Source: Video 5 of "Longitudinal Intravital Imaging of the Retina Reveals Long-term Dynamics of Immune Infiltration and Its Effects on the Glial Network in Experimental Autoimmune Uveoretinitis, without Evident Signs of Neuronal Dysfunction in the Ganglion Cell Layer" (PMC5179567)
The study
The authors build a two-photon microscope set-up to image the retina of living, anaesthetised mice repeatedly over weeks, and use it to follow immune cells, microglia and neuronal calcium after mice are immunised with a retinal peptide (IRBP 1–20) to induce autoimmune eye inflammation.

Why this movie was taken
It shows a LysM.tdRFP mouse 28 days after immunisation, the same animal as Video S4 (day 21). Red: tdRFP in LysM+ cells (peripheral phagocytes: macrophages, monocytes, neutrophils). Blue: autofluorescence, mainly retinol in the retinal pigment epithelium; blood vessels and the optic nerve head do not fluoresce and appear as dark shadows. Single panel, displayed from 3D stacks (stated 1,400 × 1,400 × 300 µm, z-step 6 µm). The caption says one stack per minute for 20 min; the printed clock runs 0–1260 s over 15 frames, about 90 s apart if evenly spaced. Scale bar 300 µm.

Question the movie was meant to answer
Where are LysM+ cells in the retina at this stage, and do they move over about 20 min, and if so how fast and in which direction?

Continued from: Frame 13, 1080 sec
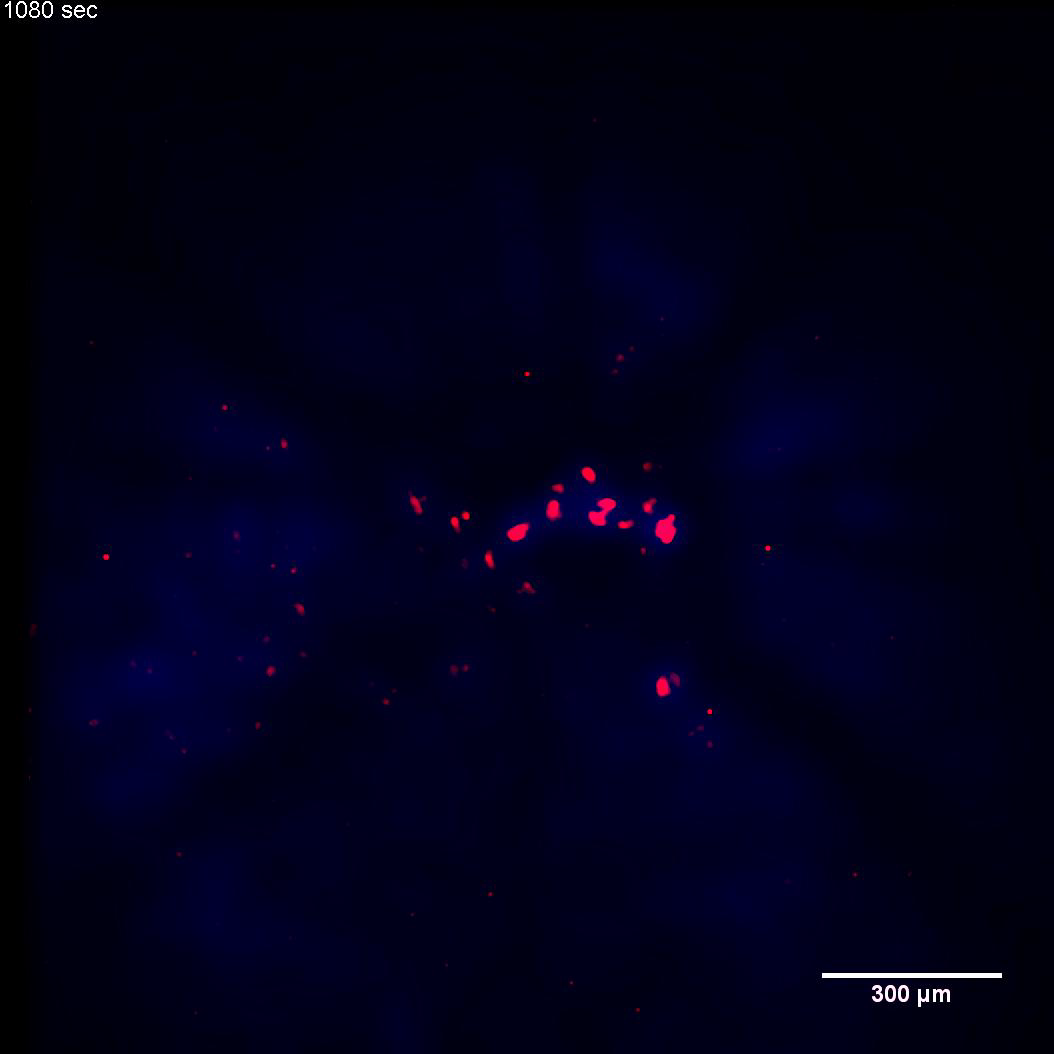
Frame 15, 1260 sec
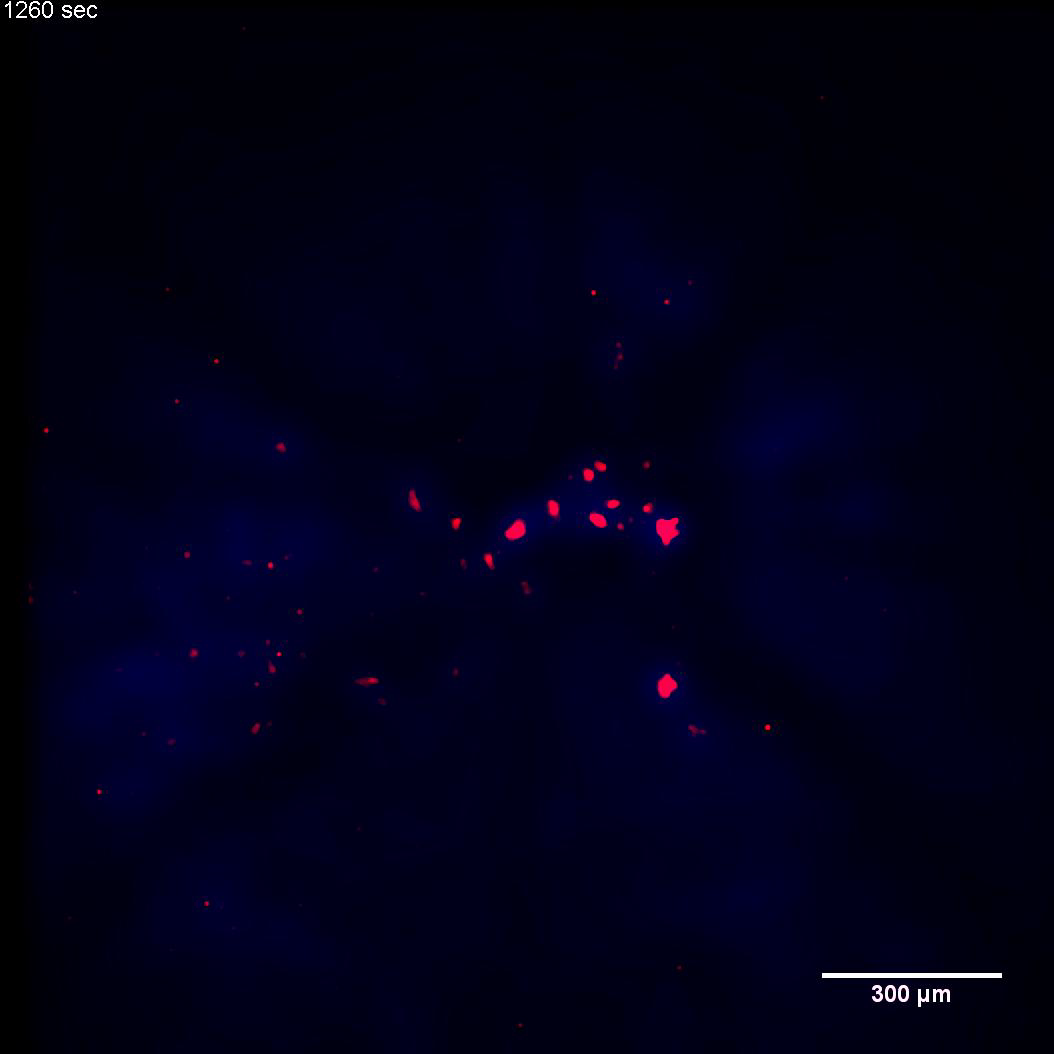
The LysM+ phagocytes around the optic nerve head end the recording as arrested as before, their main bodies within about 7 µm of where they were three minutes earlier. With no shared heading over 21 minutes, they are probably retained by adhesion to vessel or tissue rather than following a chemotactic gradient.

The top body gains a neighbour about 25 µm away that persists from 1170 to 1260 s. This could be a separating or arriving cell, but the companion beside the large lower-right body lies at a similar offset, so eye movement remains plausible. That lower-right companion is gone by 1260 s, and the central pair is again two bodies.

The cell-sized body near the right-hand one vanishes at 1170 s and is only a speck at 1260 s, so its growth was not sustained. The cell below the disc vanishes and returns faintly in place. In the lower-left vessel shadow, a small cell lengthens to about 38 µm without clear travel. A cell at this site had the same length at 720 s, so this may be the same adherent cell stretched along a vessel, though motion during scanning could do the same.

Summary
The retina normally excludes most blood phagocytes. In this model, IRBP-primed T cells are known to open its barriers and recruit them, and LysM+ cells gather around the optic nerve head and along vessels [PMC4336748]. At day 28, large LysM+ cells or clusters occupy the optic nerve head, with others scattered through the vessel shadows and RPE-backed sectors. From 0 to 1260 s the large bodies keep their places, probably anchored to vessel or tissue, while their outlines vary. Lobes in several bodies at 270, 540 and 720 s, and repeated joining of the central pair, follow a similar diagonal, so eye movement is likelier than contact or extension.

Smaller cells often return to fixed sites left of, below and beside the disc. The curved lower-left cell, lost after 0 s, has a counterpart within about 15 µm in most frames from 450 to 990 s and again near the end, so one adherent cell may be intermittently detected, or one site reoccupied. Fainter outlying spots thin out, especially below the disc, but RPE autofluorescence falls by about half there, so poorer detection or lost RPE signal could explain this as well as departure.

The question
Partly answered. LysM+ cells concentrate at the optic nerve head, with a large body below and to its right and smaller cells mostly in the left and lower sectors. Comparing 0 and 1260 s, the large bodies shift by no more than about 20 µm, a net speed below 1 µm/min, with no common direction. Frames between show the same positions, so arrest is the clear result; the same mouse at day 21 also shows the large bodies at the disc staying in place for 8 min. No cell shows convincing migration. One upper-left cell drifts outward late on, but widely separated cells in the left half shift the same way by 9–17 µm after 810 s, as local eye or tissue displacement would cause. Faster small cells cannot be tracked at 90 s spacing, so their speeds and directions remain unknown, and depth is unresolved.

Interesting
1. Persistence rises with size. About 84% of LysM+ spots wider than about 15 µm recur within 12 µm after 90 s, against about 10% of spots under 8 µm. Large cells are thus mostly stationary, while specks could be cells in flow, as LysM+ cells do travel fast through normal retinal vessels [PMC4336748], or noise and RPE signal. I favour a mixture, with low confidence. Imaging every second or faster with labelled vessels, plus an unlabelled control mouse, would separate these.

2. Cells repeatedly reappear at fixed sites just below the disc and in the lower-left vessel shadow. These may be resident cells crossing the detection limit, or adhesion sites reused by new arrivals. I moderately favour persistence. Photoconverting single cells would separate these options; blocking integrins would test adhesion.

3. The large LysM+ bodies carry a halo in the RPE-autofluorescence channel. A diffuse glow also fills the centre of the disc at day 21 in this mouse and in the CD4-EYFP mouse, so the central part need not come from tdRFP. The large body below and to the right of the disc keeps its own halo while the surrounding RPE dims. Cultured macrophages that eat rod outer segments become autofluorescent [PMC3265176], so debris-loaded phagocytes could contribute, but bleed-through or scattered light is at least as likely. Confidence in a biological source is low. Spectral or lifetime imaging, with single-label controls and histology for photoreceptor debris, would decide.

